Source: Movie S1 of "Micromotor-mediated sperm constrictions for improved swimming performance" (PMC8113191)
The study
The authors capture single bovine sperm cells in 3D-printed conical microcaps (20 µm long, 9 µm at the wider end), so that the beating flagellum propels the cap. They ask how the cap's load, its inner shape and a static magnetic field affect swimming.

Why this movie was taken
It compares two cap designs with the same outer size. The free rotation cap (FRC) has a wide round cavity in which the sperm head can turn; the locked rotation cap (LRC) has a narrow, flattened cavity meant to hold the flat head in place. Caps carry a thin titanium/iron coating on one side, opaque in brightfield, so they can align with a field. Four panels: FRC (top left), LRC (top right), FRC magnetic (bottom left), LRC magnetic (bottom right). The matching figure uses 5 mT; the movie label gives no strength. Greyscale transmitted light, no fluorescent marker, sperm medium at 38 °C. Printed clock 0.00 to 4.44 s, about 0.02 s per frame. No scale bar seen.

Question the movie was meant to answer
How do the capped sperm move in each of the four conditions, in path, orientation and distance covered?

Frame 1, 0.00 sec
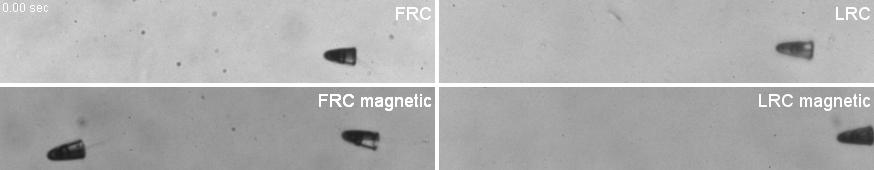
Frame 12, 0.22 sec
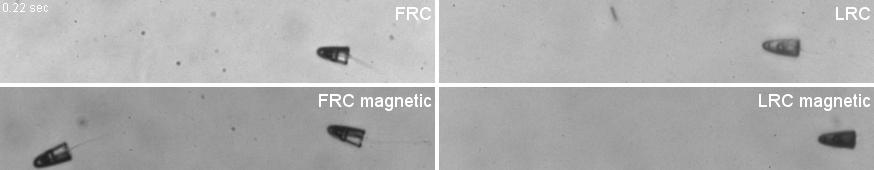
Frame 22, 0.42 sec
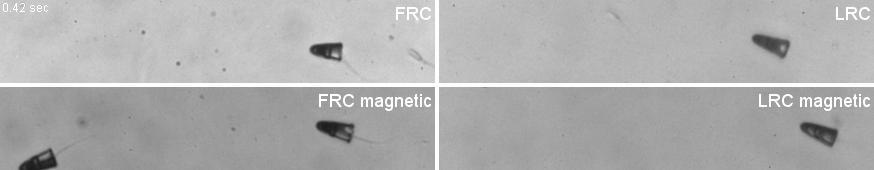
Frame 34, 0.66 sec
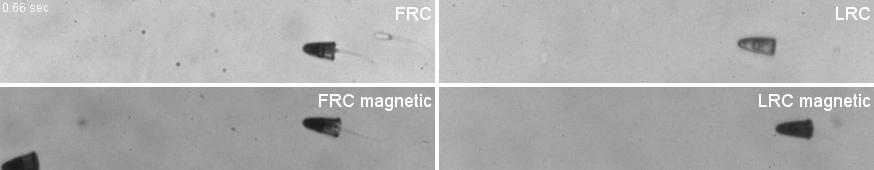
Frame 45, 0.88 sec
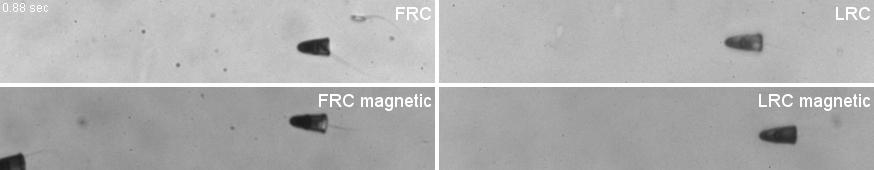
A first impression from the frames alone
The locked magnetic cap rolls in alternating slow and quick half-turns. Seen: the windows are clearest near 0.12, 0.50, 0.80, 1.22, 1.55, 1.94, 2.26, 2.68, 3.02, 3.48, 3.80 and 4.22 s. Half-turns ending with the open end on one side take about 0.38-0.46 s, and the other half about 0.30-0.34 s, in every cycle. The tilt is also lopsided (about +13 and -23 degrees), larger at the end of the slow half. Inference: roll is driven against a torque that depends on roll angle. Candidates are a magnetic easy axis oblique to the cap, attraction to or drag from a nearby wall, a coating that makes one side heavy, or a beat that yields more torque in one orientation. The background predicts heading control, not a once-per-turn modulation of roll. A constant roll with an out-of-plane cone axis could also make the two openings look unequally spaced.

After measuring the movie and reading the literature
A capped sperm rolls unevenly every turn
In the one locked magnetic cap filmed here, the swimming sperm does not spin its cap steadily: in all six turns or part-turns the cap lingers with its metal side facing one way and hurries through the opposite side, for a reason this movie cannot identify.

The test that would decide the cause is missing: no movie shows this cell with field on, off and reversed. What follows is firm for one cap and tentative beyond it.

The sperm in the locked magnetic cap turns it about six times in 4.4 s. Metal covers one side, so the cap looks dark when the coat faces or backs the lens and shows a bright window when it is to one side. I tracked it in every frame. Half-turns alternate: 0.375-0.435 s (6) and 0.316-0.375 s (5), with the same sign in 9 of 9 local comparisons while the roll slows. Tilt alternates alike without overlap. The lower window lasts 1.3-1.8 times as long as the upper, 6 against 6, without overlap. The observation is confirmed, though the first reader's gap was somewhat large.

Is it perspective? A cap turning steadily on a pitched cone would make the dark phases unequal but leave windows equal and tilt split evenly (model). The inequality is in the windows, so roll itself very probably varies.

Is it magnetic? The tilt is: it follows roll by 36-37 degrees in both magnetic panels against 8 or less in both others, and the wobble is present with field on and absent off in one cap. A moment inclined in the coat plane fits. The paper already describes constant-angle helical swimming and plots this wave in Fig. 4b; simulated magnetic bacteria do likewise.

The cause of uneven roll is untested. A uniform field gives no torque about its own direction, which favours wall, weight or beat. The locked cap without field leans the same way, but weakly: ratio 1.06, 7 of 9 local comparisons, one of six dwell settings not significant. Free-rotation panels have only three complete windows each; MOESM6 agrees on body side at four of six settings, with p never below 0.05. Against a simple account, field-on MOESM3 is slow on the opposite side, and two of its six long excursions (0.54, 0.66 s) are barely long. With field off that cap seems to stop rolling (3.6 and 3.0 s), yet two other free-rotation caps keep rolling, and it is only 10 pixels long. Coat weight scales wrongly by my estimate. A misaligned or non-uniform field remains possible.

I found no mention of uneven cap turns in the parts read, which use windows only for mean frequency. Discontinuous rolling of bovine sperm is known. What remains new is a regular long-short alternation tied to the coated side, in one cap: a modest new case of a known kind.

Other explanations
(a) Steady roll of a pitched cone seen in projection: about 7%. Tested in a model: for tilt in the coat plane and constant rotation about a fixed axis, pitch of 0-32 deg unbalances the dark phases but leaves U and L windows equal and tilt sign 50/50. Seen: dwell ratio 1.3-1.8, tilt fraction about 0.55. Not modelled: optical thickness, a drifting axis, tilt out of the coat plane. Length difference between dark phases is -0.1 to 0.6 px of 39, only a weak test.
(b) Field or magnetic axis acting on roll directly (misaligned or non-uniform field, changing moment): about 25%. Larger effect in magnetic LRC than in field-free LRC (1.16 vs 1.06) and the MOESM3 on/off change support it; field direction was not measurable.
(c) Coat weight alone: about 10%. My estimate from 5/10/5 nm Ti/Fe/Ti gives about 10% of roll drag in FRC and 3-4% in LRC; dwell ratios suggest about 12-20%, not falling with faster roll. Roll sense is unknown, so the sign is untested.
(d) Sideways lighting or focus: under 8%. Against: tilt timing agrees, and the slow image side swaps in MOESM6 when heading reverses. For: in the 3 field-on caps the slow image side is the same regardless of heading, so a lab-fixed cause (lighting or field) is not wholly closed for those.
(e) Beat torque varying with pose: about 20% (inside family 2), natural in LRC, weaker in FRC where the head turns about 6 Hz in a 0.4 Hz cap.

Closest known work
Nearest for uneven rolling: PMC8387022 (opened by keyword): bovine sperm roll rapidly and discontinuously, with non-constant intervals. Same cell and idea; free cells, and no regular long-short order in the passages read. What is left as new: a regular long-short alternation tied to which side of the cap is coated, counted in one cap.
Nearest for the tilt: PMC8113191 (source, opened) and PMC7987682 (opened by keyword): a simulated magnetic bacterium with inclined moment precesses on a large helix about the field. Nothing left as new there except the coat-plane direction of the tilt.
PMC4354980 (opened by keyword): mouse sperm roll episodically, sometimes failing; no cap.
PMC12910435 (abstract opening only): weight and wall effects on coated Janus swimmers; about heading.

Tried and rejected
Splices and repeats. Window peak timing as sole clock; replaced by flank difference, dwell and tilt. Pitched steady cone. A general rule 'slow with the coat on the swimmer's right': fits the 4 main panels, MOESM6 and field-off MOESM3, fails in field-on MOESM3; made after seeing the data, so dropped. My earlier wording 'even without magnetism' is withdrawn: the field-free evidence is one LRC with a small bias and one FRC with three complete windows, all still iron-coated.
Not possible: same-cell field test for LRC, roll sense, wall height, field direction. MOESM3 kept every second frame and its seconds are inferred from the paper's 20 s axis.

